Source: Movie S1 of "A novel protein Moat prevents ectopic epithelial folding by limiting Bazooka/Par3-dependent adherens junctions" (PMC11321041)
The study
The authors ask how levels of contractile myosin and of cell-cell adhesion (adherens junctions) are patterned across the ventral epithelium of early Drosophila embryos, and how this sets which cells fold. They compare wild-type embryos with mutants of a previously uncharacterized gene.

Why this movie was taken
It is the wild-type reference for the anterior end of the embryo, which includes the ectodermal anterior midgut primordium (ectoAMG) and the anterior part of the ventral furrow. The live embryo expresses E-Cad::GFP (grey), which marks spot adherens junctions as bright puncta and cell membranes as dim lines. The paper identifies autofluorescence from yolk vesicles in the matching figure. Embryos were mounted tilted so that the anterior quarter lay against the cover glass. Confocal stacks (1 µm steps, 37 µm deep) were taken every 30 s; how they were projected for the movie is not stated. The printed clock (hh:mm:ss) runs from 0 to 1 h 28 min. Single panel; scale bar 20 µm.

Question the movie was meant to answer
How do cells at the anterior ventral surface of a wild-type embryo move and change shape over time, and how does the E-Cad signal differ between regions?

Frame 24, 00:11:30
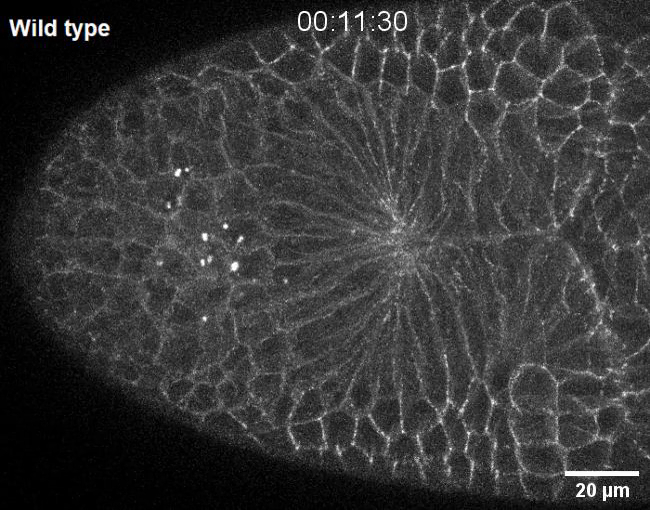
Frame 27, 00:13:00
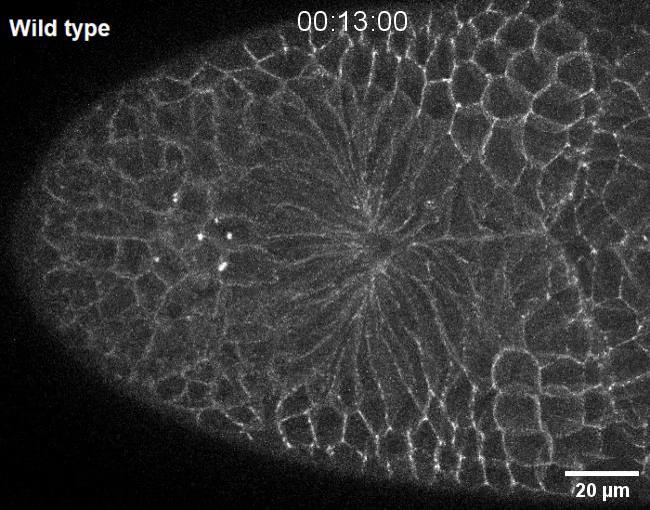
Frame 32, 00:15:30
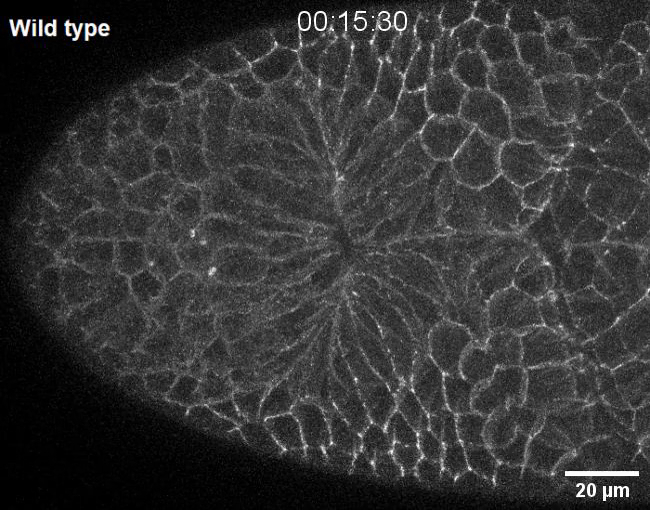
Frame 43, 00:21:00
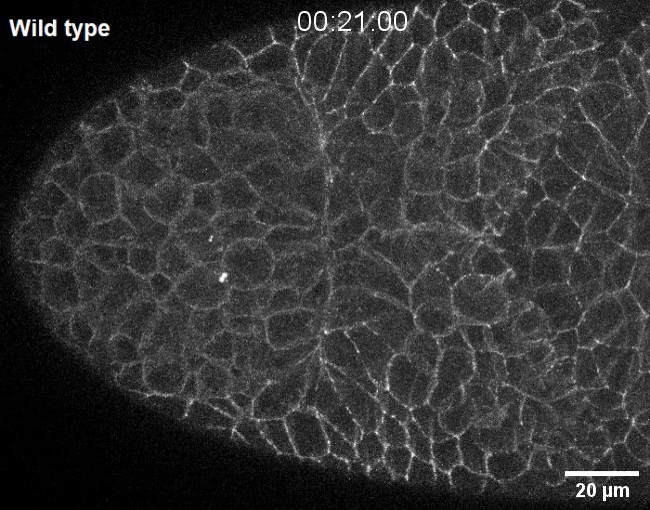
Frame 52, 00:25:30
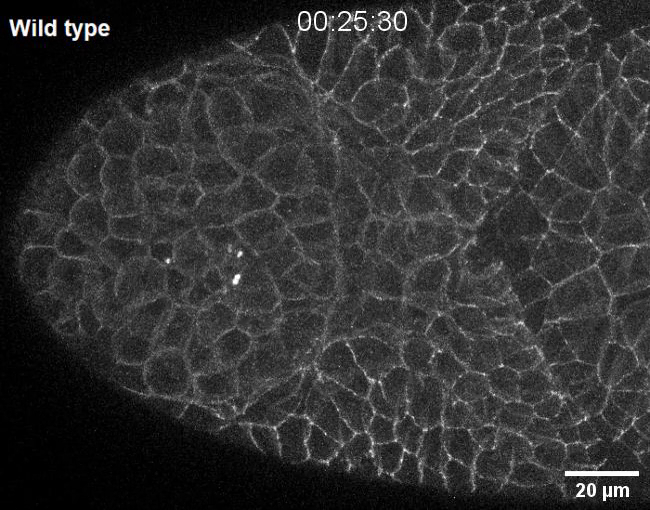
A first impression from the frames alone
The single convergence focus splits into two foci that separate toward opposite flanks along a transverse line. Seen: the single E-Cad-rich focus at 11:30 opens into a hollow by 13:00. Crowded cell ends then lie on both sides of the midline. By 15:00-22:30 these two foci move apart along a line crossing the axis, and spokes persist longest at its lateral ends (to about 25:30). Inference: the pulling front may turn from travelling headward to travelling sideways, rather than simply running out. The transverse line could then mark a tissue boundary that the wave follows, perhaps between endodermal/mesodermal and ectodermal anterior midgut tissue. A T-shaped end to the anterior furrow may fit known fate maps, but the live splitting of the focus is not explained by the background.

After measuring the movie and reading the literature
Fly furrow's head end closes outward both ways
In one wild-type fly embryo, the point where cells crowd together at the head end of the belly furrow gave way to two points that moved apart to left and right, leaving a seam across the body axis where the known Y-shaped end forms.

What cannot be tested here comes first: there is no second live wild-type embryo at this stage, no depth information, no fate marker in this embryo and no mechanical or myosin perturbation. What follows is one embryo, both sides.

The ventral furrow of the fly ends in the head in a fork, and this movie shows the fork forming. One dominant E-Cad focus travels headward until about frame 18. A shoulder appears beside it by frame 20 and first drifts towards the midline. By frame 26 two foci flank an opening pit. They separate from 16 to 56 um by frame 46, about 2 um/min each, while headward travel stops (scale). The first reader's observation holds, with a refinement: side sites take over from a fading centre.

Are the foci a moving front or drifting tissue? At frames 28-38 they outrun nearby tissue in 12 of 12 overlapping samples. But part of that lead comes as jumps between neighbouring bright sites; between jumps they move only slightly faster than the tissue. Site-to-site handover is the natural reading of a closing crease, yet tracker switching is not excluded. After frame 40 tissue flow accounts for much of the motion.

Is it contractile? Movie S5 is the same embryo, 20 frames later in numbering, and supplies the myosin channel. Myosin occupies the centre at frame 23 and leaves as the pit opens. During frames 29-34 it is absent at the lower focus (0 of 6 frames above control) and patchy at the upper (4 of 6). At frames 35-43 it is above control in 9 of 9 and 8 of 9 frames, and it returns at the seam's middle at frames 38-40. Against equally E-Cad-bright sites it beats the 90th percentile in only 5 of 9 frames. An active lateral wave is possible, not shown; passive zippering suffices. The reader's refutation, myosin staying on the midline, is not met.

The border guess is reasonable but inferred: fixed embryos place Hkb+ ectoAMG before the Y-shaped end and Gt+ cells inside it. The cells behind are thus the authors' uncharacterised Gt+ cells, not endoderm. In 2 of 2 moat movies the front runs straight, judged by eye.

The source paper names and outlines the Y shape and credits older work I did not open. Axial furrow propagation without a myosin wave is known. What remains new is a live description, in one embryo, of how a known shape arises.

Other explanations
1. Passive zippering: sinking of the midline draws side cells in and the crease ends move outward. For: lower focus moves with no myosin excess in 6 of 6 frames (29-34), upper without it in 2 of 6. Against: later myosin at both foci. 0.6; it is one mechanism for the best explanation.
2. Active lateral myosin wave. For: at frames 35-43 myosin at the foci exceeds the general control 95th percentile in 9 of 9 frames (upper) and 8 of 9 (lower). Against: compared with equally E-Cad-bright sites it exceeds the median in 9 of 9 frames (1.1-1.7 times) but the 90th percentile in only 5 of 9, with just 2-3 peaks per frame; myosin also returns at the seam's middle at frames 38-40 (15-18.5, control about 13); the signal is a line on the crease, not medial patches. 0.2.
3. Foci carried by outward-spreading head tissue. For: late frames, and modest speed between jumps. Against: 12 of 12 samples at frames 28-38. 0.15 as main cause.
4. Projection or optical artefact of the pit wall. Against: cell outlines converge on both foci and fixed SEM shows the fork. 0.05.

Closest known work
Nearest: PMC11321041 (source; text passages and Figs 1-3 opened). Same Y-shaped end and tissue border. Left as new: the live sequence only, that is side sites taking over, diverging at about 2 um/min each, in one embryo.
PMC9187723 (passages opened): furrow propagates to both poles without a travelling myosin wave. Same kind of moving fold front; differs in being along the axis, and no forked end in the passages found.
PMC2758545 (passages opened): asynchronous invagination along the axis in mutants; no forked end in the passages returned.
PMC7054018 (opened): keyword search gave no match. PMC9262390 (passages opened): mesoderm pull orients head divisions; no split found.
PMC4846315 and PMC7717907 seen only as search results. Hartenstein 1985, Technau and Campos-Ortega 1985 and Reuter and Leptin 1994, which the source cites for the shape, were not opened and may describe its formation.

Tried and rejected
S5 as a replicate: rejected, same embryo (control matches of S4 and S6 to S1 gave at most 0.08).
Myosin excess as proof of an active wave: not supported beyond the 90th percentile of matched sites in 4 of 9 frames.
Pure carriage by tissue at frames 28-38: disfavoured, but weakened by track jumps.
Numerical no-split test in moat: too noisy, many peaks near the midline.
Early headward PIV values hit the search limit (-14 px), so only lateral values were used; several early windows had low correlation.

